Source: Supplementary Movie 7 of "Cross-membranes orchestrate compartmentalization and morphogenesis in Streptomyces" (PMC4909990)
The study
Streptomyces are filamentous bacteria that grow as long, branching hyphae holding many chromosomes, with only occasional cross-walls. The authors use light and electron microscopy to study membrane assemblies inside vegetative hyphae and test what they do there.

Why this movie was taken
It is one of a set of FRAP (fluorescence recovery after photobleaching) experiments on living hyphae of S. coelicolor constitutively expressing free eGFP in the cytosol and stained with the membrane dye FM5-95. The cell wall is not stained. The region on one side of a membrane assembly is bleached (25% laser intensity, 8 s); the bleached region is not marked in the frames seen. Panels, left to right: eGFP (green), FM5-95 (red), overlay of the two, and transmitted light; the panels are unlabelled, so this reading comes from colours and methods. There are 25 frames, one every 17 s, with a printed clock from -51 s to 357 s; negative times are presumably before bleaching. Images were background-corrected. Scale bar 5 µm.

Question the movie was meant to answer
After bleaching on one side of a membrane assembly, how does GFP fluorescence change over time in the bleached region and in the neighbouring part of the hypha?

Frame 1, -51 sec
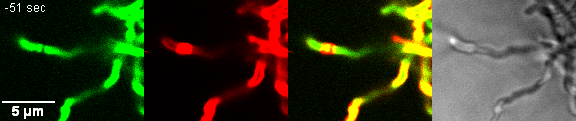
The hypha reaching out from the mycelial clump is a single walled tube of *S. coelicolor* cytoplasm, normally extended at its tip and holding many chromosomes, with cross-walls only rarely dividing it. Constitutively expressed free eGFP fills its cytosol, while FM5-95 outlines its membranes. About 1.3 µm behind the visible end, membrane is concentrated in a compact, intense FM5-95 block roughly 1.5 µm long (blur and display saturation enlarge it) across the hypha's width. There one clear, narrow gap and a fainter one notch the eGFP, so membrane seems to displace cytosol, with some cytosol probably held between the layers. Whether this assembly seals the tube cannot be judged from a still image, and because the wall is unstained, an ordinary cross-wall within it cannot be excluded.

Before bleaching, the hypha carries bright eGFP on both sides of the assembly. That does not prove exchange, since each side could make its own protein. The signal fades toward the clump, probably because the hypha leaves the focal plane.

Bleaching one side will separate these possibilities. In *E. coli* free GFP diffuses at about 3-14 µm²/s (PMC3182251), fast enough to cross a few micrometres within seconds, but crossing an assembly can be slower: beside a permeable one in a companion recording, the bleached region needed half a minute to a minute for half its recovery while the other side dimmed. A sealed barrier should preserve a sharp difference, as new synthesis and eGFP maturation would restore little in six minutes.

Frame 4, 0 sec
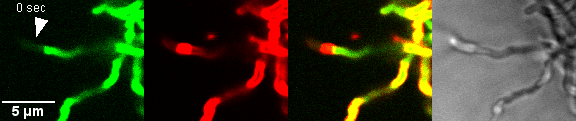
The bleach has destroyed most eGFP fluorescence in the outer segment, about 2.3 µm long, leaving roughly an eighth of its displayed level, while the hypha just behind the main gap stays bright. The arrowhead evidently marks the bleached side. Before the bleach both sides stayed bright, with slight dimming of both markers in the outer segment, probably focus drift. Now fluorescence stops abruptly at the gap, inside the FM5-95-rich assembly.

This step is already informative. Across a permeable assembly in a companion recording, the same kind of exposure left the neighbouring cytosol dimmed in a gradient toward the bleach. Here the stretches of the neighbour that are not display-saturated lose little or nothing and the edge is sharp, which suggests a barrier, though slow leakage needs the later frames. The cytosol overlapping the outer part of the assembly also went dark, so it was either bleached directly or continuous with the segment; the seal probably lies at the main gap.

The FM5-95 outline of the bleached segment falls by about 40% at the same moment while the neighbour's does not, so the light probably bleached dye too. The assembly keeps its place and the hypha looks intact, so the eGFP loss reflects bleached fluorophore rather than spilled cytoplasm.

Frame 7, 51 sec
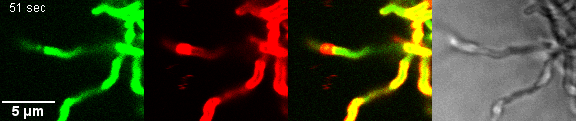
The bleached segment regains some eGFP fluorescence within the first 17 s, reaching at most about a third of its pre-bleach level, then loses about a quarter of that signal by 51 s instead of continuing upward. The step across the main gap remains sharp, and the neighbouring hypha shows no visible loss. Free eGFP leaking steadily through the FM5-95-rich assembly should keep refilling the segment: in a companion recording of a permeable assembly, the bleached side was still climbing at this time. An early rise that stops and reverses argues against an open passage, though not against a very slow leak or a brief one.

The quick return probably comes from eGFP recovering from a reversible dark state, or from unbleached eGFP mixing in from elsewhere in the same compartment; a small focus shift could contribute. Transmitted light hints that the hypha continues out of focus beyond this segment, but no eGFP is visible there, so that stretch is an uncertain reservoir. The later decline exceeds the segment's FM5-95 dimming, so focus drift explains only part of it, and imaging bleach of a small, unreplenished pool may explain the rest.

The cytosol overlapping the assembly's outer part brightens at the same time and stays about one and a half to two times brighter than the segment. That fits a pocket loosely connected to it or less completely bleached, with the main step still at the main gap.

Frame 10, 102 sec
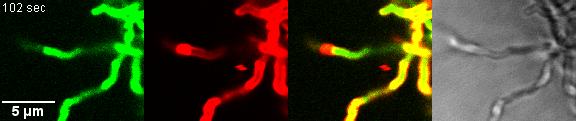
The two cytosols remain separate: the bleached segment gains no further eGFP and loses about another fifth of its faint signal between 51 and 102 s, while its neighbour stays bright right up to the boundary. A leak large enough to matter should have produced a creeping rise, so its absence strengthens the case that the early return came from within the bleached compartment or from dark-state recovery. The segment's FM5-95 also dims, but only about half as much, while the neighbour's outlines sharpen, so the dimming probably combines focus drift with imaging bleach. New eGFP synthesis adds nothing visible.

Beside a permeable assembly in a companion recording, the bleached cytosol had made most of its recovery by this time and the other side had dimmed. Holding the step for 100 s therefore implies a passage closed, or very nearly closed, to a 27 kDa protein. Smaller molecules could still pass.

The FM5-95 assembly holds its place, ending in an abrupt face across the hypha, beyond which membrane only lines the sides. The eGFP step lies about 0.4 µm inside that face, so the barrier is probably there, though an unstained cross-wall remains possible.

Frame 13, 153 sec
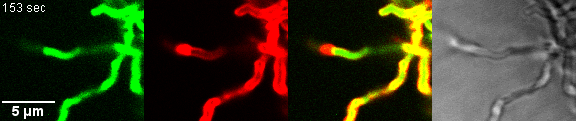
The barrier still holds. Between 102 and 153 s the bleached segment gains no eGFP and keeps fading, losing roughly another quarter, while its neighbour stays bright up to the same sharp edge inside the FM5-95-rich assembly. The segment's FM5-95 falls by about half as much, so part of the fading is probably the outer segment slipping out of focus, and the rest perhaps imaging bleach of a pool that nothing replenishes.

Holding this long narrows what kind of leak is possible. If free eGFP diffuses here as in *E. coli* (3-14 µm²/s, PMC3182251), my rough estimate is that one open pore tens of nanometres wide in a thin partition would refill a compartment this size in seconds, whereas a channel of that width winding through a micrometre of stacked membrane would need a minute or more. Any remaining opening is therefore probably very narrow, blocked, or closed to proteins of this size, although a much longer bleached compartment would fill more slowly.

The assembly also stays put, as expected of a stable structure rather than membrane passing through the hypha. Whether the stacked membrane itself seals the tube, or a hidden cross-wall does, is still unresolved.

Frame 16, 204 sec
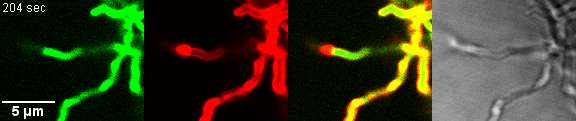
The two cytosols stay separate through 204 s. The bleached segment shows no sustained eGFP gain, and for this interval it is nearly steady, with only small frame-to-frame flicker. Its neighbour remains bright up to the same sharp edge within the FM5-95-rich assembly. Nearby unbleached hyphae also keep their eGFP, so imaging bleach alone is unlikely to be hiding a substantial refill, although focus drift could mask a small one.

A leak through a long, narrow channel should still raise the segment steadily, and more than three minutes without a net rise leaves room only for a very small one. A hidden cross-wall need not behave differently: in *S. albus*, electron tomography found junctions with a lumen about 9 nm wide in half of eight vegetative septa and none in the rest, and GFP reportedly crosses some *S. coelicolor* septa but not others (PMC7541840). Holding eGFP back therefore does not by itself tell stacked membrane from wall.

The assembly remains fixed and strongly stained, with little eGFP in its bleached part, as expected if it is mostly membrane or connected to the bleached cytosol.

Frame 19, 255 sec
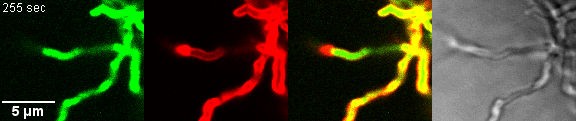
The barrier still holds at 255 s: the bleached segment gains no eGFP and instead fades by roughly another quarter, and the sharp step inside the FM5-95-rich assembly does not move or soften. The neighbouring hypha keeps its eGFP width, its membrane outlines sharpen a little, and its stretch nearer the mycelium brightens by a tenth or more, while the outer segment and the assembly's stained outline shrink. The focal plane is probably moving toward the mycelial end of a tilted hypha, which explains these opposite changes better than eGFP crossing over.

The neighbour's steady brightness is weak evidence about exchange. It probably shares cytoplasm with the larger mycelium, which could replace a modest loss, and focus is improving there, so the bleached segment is the more sensitive test, and it stays dim.

If assemblies like this commonly seal hyphae, they could let stretches of one filament keep separate protein pools, or confine damage, despite sparse cross-walls. That role is a guess; this movie shows only the block to eGFP.

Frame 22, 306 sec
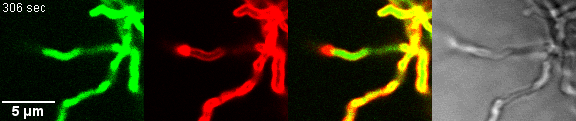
The cytosols remain separate at 306 s: the bleached segment gains no eGFP and sits close to background, while its neighbour still ends within the FM5-95-rich assembly. With no sustained rise for about five minutes, the seal looks stable rather than slowly leaking.

The neighbour's out-of-focus stretch toward the mycelium, whose eGFP is not clipped by the display, brightens clearly, by roughly a tenth to a quarter over this interval. The cytosol right beside the boundary dims by about a sixth and its edge begins to soften. A leak would put the missing eGFP on the bleached side, which does not brighten, and the assembly's own stained outline shrinks at the same time. Focus moving toward the mycelium fits all of these changes, so the neighbour's brightness cannot serve as a test of drainage.

One alternative remains. The assembly was present before bleaching, but the movie cannot show that it was already sealed then; intense light might have damaged the segment and closed a passage during the exposure. Damaged fungal hyphae plug their septal pores (PMC5745230), but I know of no such response here and saw no abrupt change in the assembly at the bleach, so a pre-existing barrier seems more likely.

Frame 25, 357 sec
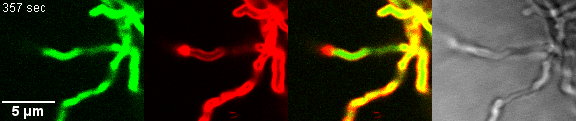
The two cytosols end the recording still separate. From 306 to 357 s the bleached segment stays near background, with no eGFP gain, while its neighbour remains far brighter up to the assembly, which has not moved. The neighbour's stretch toward the mycelium keeps the brightness it had at 306 s, while the edge beside the assembly is a little dimmer and softer, as expected if the focal plane has settled nearer the mycelial end.

Over nearly six minutes, then, the bleached side made only a brief, partial early recovery that later faded, and nothing in the neighbour can be read as drainage. Free eGFP that could cross would have moved toward equal levels: across a permeable assembly in a companion recording, the bleached side refilled and the other side dimmed within about two minutes. This site therefore behaves as a stable barrier to a protein of this size. That divides the cytosol functionally, although ions and metabolites might still pass.

One hypha cannot show whether every assembly seals, and the companion recording shows that some do not. A comparable bleach in an assembly-free hypha would show how fast eGFP normally refills, while a wall stain or electron microscopy could distinguish sealing by membrane alone from a hidden cross-wall.

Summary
Streptomyces coelicolor* grows as hyphae whose cytosol is long and mostly undivided; here free eGFP fills it and FM5-95 marks the membranes. At -51 s one hypha carries bright eGFP on both sides of a dense membrane assembly spanning its width, with one clear eGFP gap and a fainter one within it. By 0 s bleaching has darkened the outer segment, about 2.3 µm long, and part of the assembly, leaving an abrupt eGFP step inside the assembly near its inner side. Within 17 s the segment regains at most about a third of its former eGFP, probably by dark-state recovery or mixing within the same compartment. It then gains nothing and fades almost to background by 357 s. Its FM5-95 fades too, but less, so focus drift explains part of this and imaging bleach perhaps the rest. The neighbouring cytosol stays bright. Its stretch toward the mycelium brightens while the edge at the assembly dims late, as expected if the focal plane moves along a tilted hypha. The assembly stays in place, although it looks more compact late on. The hypha therefore behaves as two cytosols, separated for this protein.

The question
After bleaching, eGFP makes only a brief, partial return in the bleached region, then fails to recover through 357 s, while the neighbouring hypha shows no loss that can be assigned to exchange. The contrast between -51 s and 0 s establishes the step, and 51, 153, 255 and 357 s show it persisting at the assembly. In a companion recording of a permeable assembly, the bleached side kept rising for about two minutes while the other side dimmed, so the method can detect exchange on this time scale. The movie answers clearly how fluorescence changed visibly, and strongly supports a barrier to free eGFP. It answers only partly why: a hidden cross-wall, or closure caused by the laser, remains possible. Display saturation and improving focus could hide slight loss in the neighbour, and worsening focus could mask slight recovery in the bleached segment. One hypha cannot show how general this is.

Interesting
First, FM5-95 in the outer segment falls by about 40% at the bleach, while the neighbour's outline does not, and it never returns although the dye-rich assembly adjoins it. The dye may have bleached without being replaced, suggesting limited exchange along the membrane too; the slower later fading is equally well explained by focus drift. Confidence is low. FRAP of a membrane protein, with z-stacks, would test it.

Second, a pocket of cytosol within the assembly darkens with the outer segment and brightens with it at 17 s, yet stays about one and a half to two times brighter. The assembly may have several layers, the innermost sealing and the outer one only hindering mixing, or the pocket may simply have been bleached less. Confidence is moderate for the layering and low for the seal's position. Bleaching only the pocket, then correlative electron tomography with a wall stain, would test both.

Third, the assembly looks blockier at -51 s and rounder by 255-357 s, its brightest part shortening gradually from about 1.5 to 1.0 µm. Its membranes may be remodelling, perhaps after light damage, but the neighbour's outlines sharpen over the same period, so refocusing, with some dye bleaching, is likelier. Confidence is low. Unbleached controls imaged in three dimensions would decide.

